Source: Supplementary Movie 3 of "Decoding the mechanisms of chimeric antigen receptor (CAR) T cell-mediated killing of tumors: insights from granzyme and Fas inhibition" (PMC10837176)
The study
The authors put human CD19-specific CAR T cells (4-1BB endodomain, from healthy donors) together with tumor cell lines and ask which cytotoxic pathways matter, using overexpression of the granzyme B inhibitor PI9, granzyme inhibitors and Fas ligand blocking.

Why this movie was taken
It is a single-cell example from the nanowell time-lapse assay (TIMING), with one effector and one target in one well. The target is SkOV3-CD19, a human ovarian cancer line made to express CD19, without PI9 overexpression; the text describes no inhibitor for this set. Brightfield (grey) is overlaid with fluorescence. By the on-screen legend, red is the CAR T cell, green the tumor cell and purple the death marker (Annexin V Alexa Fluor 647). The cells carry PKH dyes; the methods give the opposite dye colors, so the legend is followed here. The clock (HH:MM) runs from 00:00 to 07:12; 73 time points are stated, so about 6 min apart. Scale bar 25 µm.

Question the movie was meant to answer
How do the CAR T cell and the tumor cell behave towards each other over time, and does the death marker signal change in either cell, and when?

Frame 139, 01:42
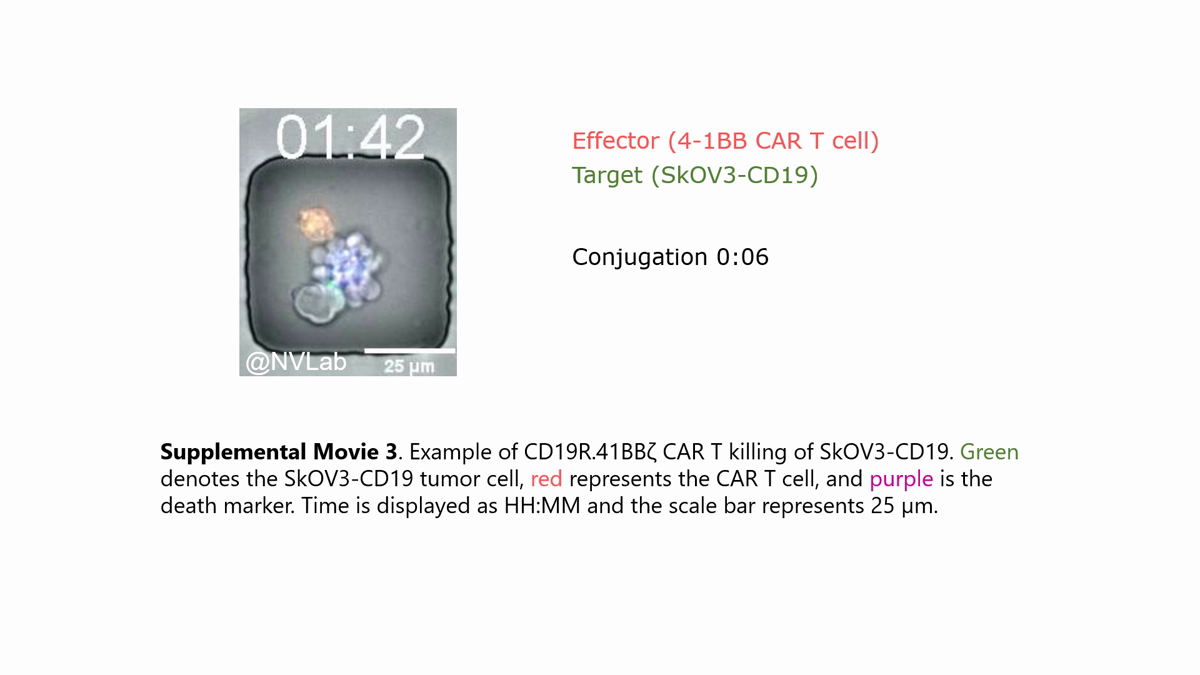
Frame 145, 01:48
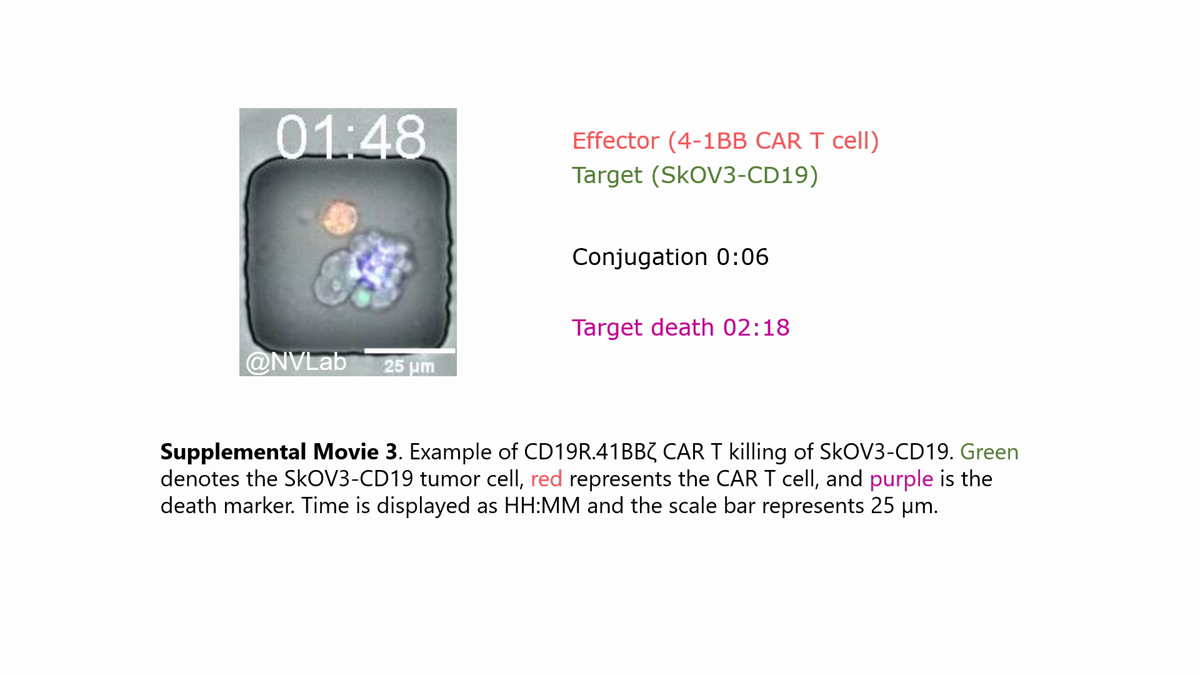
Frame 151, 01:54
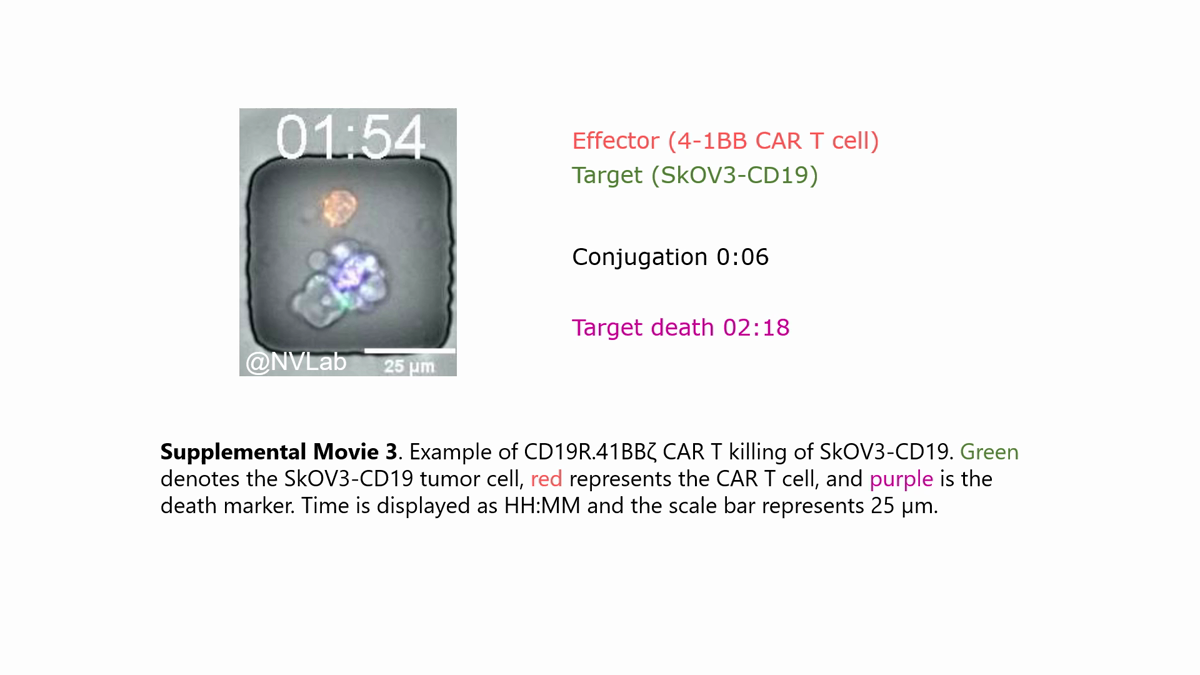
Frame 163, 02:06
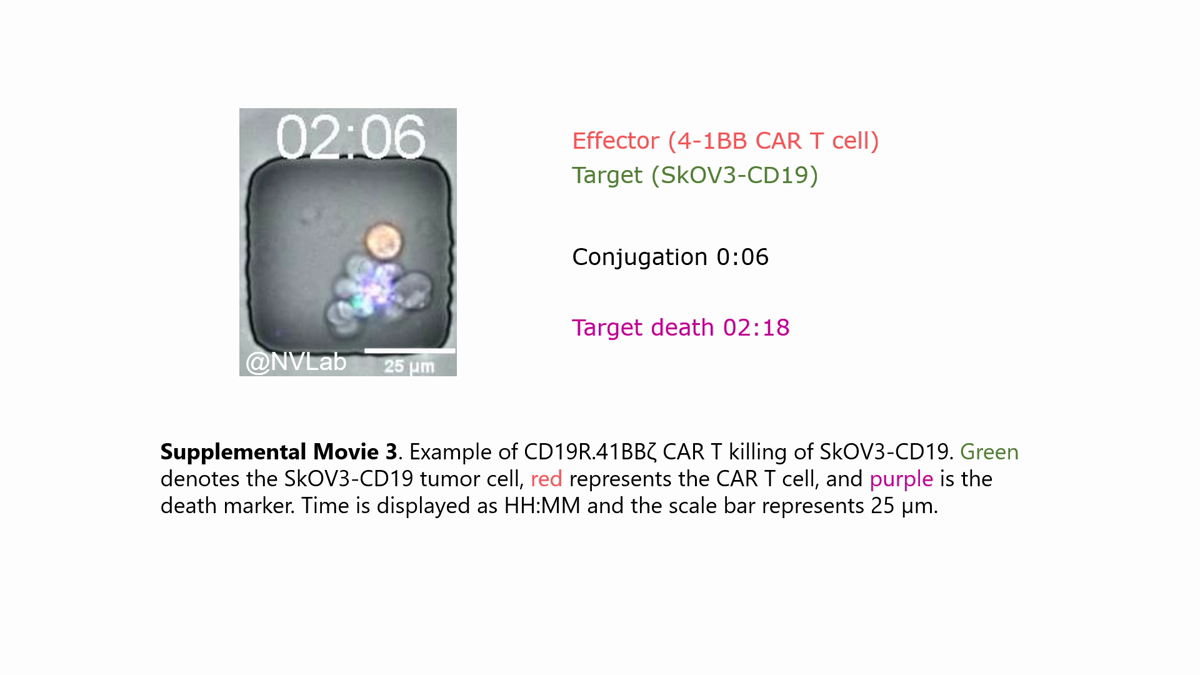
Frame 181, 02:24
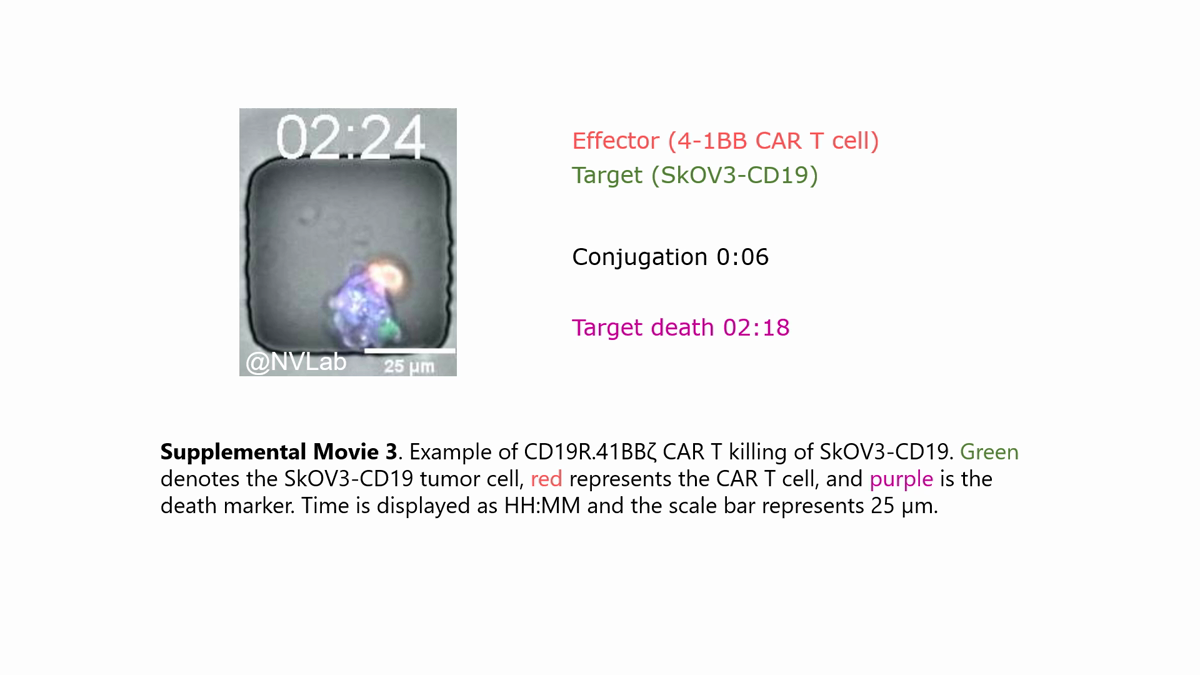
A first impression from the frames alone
The target's switch from lobed rosette to compact, Annexin V-covered body coincides with the CAR T cell's second contact. Seen: the T cell is clear of the target at 01:54, back against it at 02:06, and overlaps it by 02:18. In the same 12-18 min the pale lobes mostly vanish and Annexin V spreads from the core over nearly the whole body. The blebbed state had lasted more than an hour, including about 30 min when the T cell was loosely attached or apart. Known: perforin can permeabilize membranes, and apoptotic cells can also become lytic without further help. Inference: the first contact may have started apoptosis and the second may have supplied a lytic hit, or mechanical compression, that ended the blebbing stage. Alternatively the target reached this stage on its own schedule and the recontact was chance, or softening of the target let the T cell climb on. One pair cannot decide, but the notes treat the two events separately and their coincidence is testable across the many wells of this assay.

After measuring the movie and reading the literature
T cell's return need not finish dying cell
In one movie a blebbing tumor cell turns compact and death-marker-coated just as the killer T cell touches it again, but in the only comparable movie (a PI9-expressing version of the same line) a tumor cell makes the same change with its T cell 11 to 18 µm away, so the touch is not always needed and may be coincidence.

The decisive tests, aligning many wells and reading granule release or target leakage at recontact, cannot be run on four example movies. What can be tested is whether recontact is necessary: it was absent in 1 of the 2 SkOV3 wells shown.

In Movie 3 the tumor cell blebs from about 00:54 while the CAR T cell is attached, and has Annexin V in its core by 01:24. The T cell loosens, stands clear at 01:48 and 01:54, and touches again at 02:06. At 02:12 it lies over the rosette with the lobes still there; by 02:18-02:24 most are gone. Annexin area drifts down from 161 to 122 µm2 between 01:48 and 02:12, then reaches 244 µm2 at 02:24 and 321 at 02:54. The coincidence is real in this one pair.

Movie 4, the PI9 version of the line, goes against the causal reading. That target blebs under an attached T cell from about 01:36, forms the same rosette, and becomes compact and Annexin-covered at 03:36-03:42 with its T cell 11-18 µm away from 03:18 and not returning. The change therefore does not always need a second touch. In Movie 3 itself Annexin was on before the return and lobes were already merging, judged by eye.

Some measurements lean the other way. The delay after bleb onset was shorter with recontact, about 84 against about 120 min. Annexin in Movie 3 was flat before contact and doubled within 12 min of the overlap. The Movie 4 T cell had been within 1-2 µm until 03:12. So acceleration by a second hit, or by pressing from T cell or wall, remains possible in Movie 3, and the two wells differ in PI9 and probably anti-FasL. The NALM6 movies cannot help.

I favor apoptosis running on to its late stage by itself, at about 70%. That mechanism is inferred. Blebbing followed by ballooning without a killer cell is published; serial CTL hits are known, but before apoptosis. No dye here shows lysis.

The paper's text around these movies does not mention recontact, though its label dates death to 02:18, this transition. Two visual matches matter for reuse: Fig. 6I's anti-FasL tiles at 0:06 and 1:36 appear to be this well, so it may not be untreated; and the figure dates death earlier than the movies, 1:36 against 02:18 here and 3:12 against 03:42 for Movie 4's cell. Both should be checked with the authors.

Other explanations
1. Second lytic (perforin) hit ends blebbing in this well: about 13%. For: switch within 6-18 min of contact after a flat Annexin phase; shorter delay than Movie 4. Against: not needed in Movie 4 (0 of 1); no degranulation, calcium or leakage readout.
2. Mechanical compression or pushing by T cell or well wall: about 8%. For: T cell overlaps at 02:12-02:18, and both targets (2 of 2) lie against a wall or corner when they switch. Against: compaction persists and the body grows after the T cell moves aside.
3. Reverse causation, target softening or exposed phosphatidylserine lets the T cell climb on: about 7%. For: lobes change before contact (by eye). Against: lobes are still present at 02:12 with the T cell already on top.
4. Display or focus artefact: about 2%. Annexin area doubles with a brightfield outline change and both persist for 5 h.

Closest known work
Nearest: PMC5216131 (opened by keyword). Apoptotic cells bleb, then balloon into secondary necrosis, dependent on caspase-3-cleaved DFNA5/GSDME. Same: order of stages, no killer cell needed. Differs: macrophages and 293T, drugs or virus, permeability measured.
PMC8410835 (opened by keyword): additive cytotoxicity by serial sublethal CTL hits; several perforin events within one contact. Same: repeat contact matters. Differs: hits precede apoptosis; here apoptosis was under way.
PMC10563152 (opened by keyword): TIMING with TIL and melanoma; Annexin V is late and inconsistent relative to apoptotic bodies. Same assay; explains blebs before Annexin.
PMC6092488 (abstract only): granzyme and caspase reporters in single NK targets.
Left as new: only the untested idea that recontact speeds the late stage of an already apoptotic target (1 well).

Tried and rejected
Whole-target outline and gap in Movie 3 leaked into the well wall and were discarded. A first Movie 4 box cut off the target and was replaced in a check with outlines checked on the overlay. Target solidity did not track lobe loss (mostly 0.95-0.98 in Movie 4 before and after the switch), so lobe loss and lobe coalescence rest on eye reading. NALM6 movies cannot separate the hypotheses. Searches found no report of recontact triggering the late stage; this is a limited title-and-abstract search.

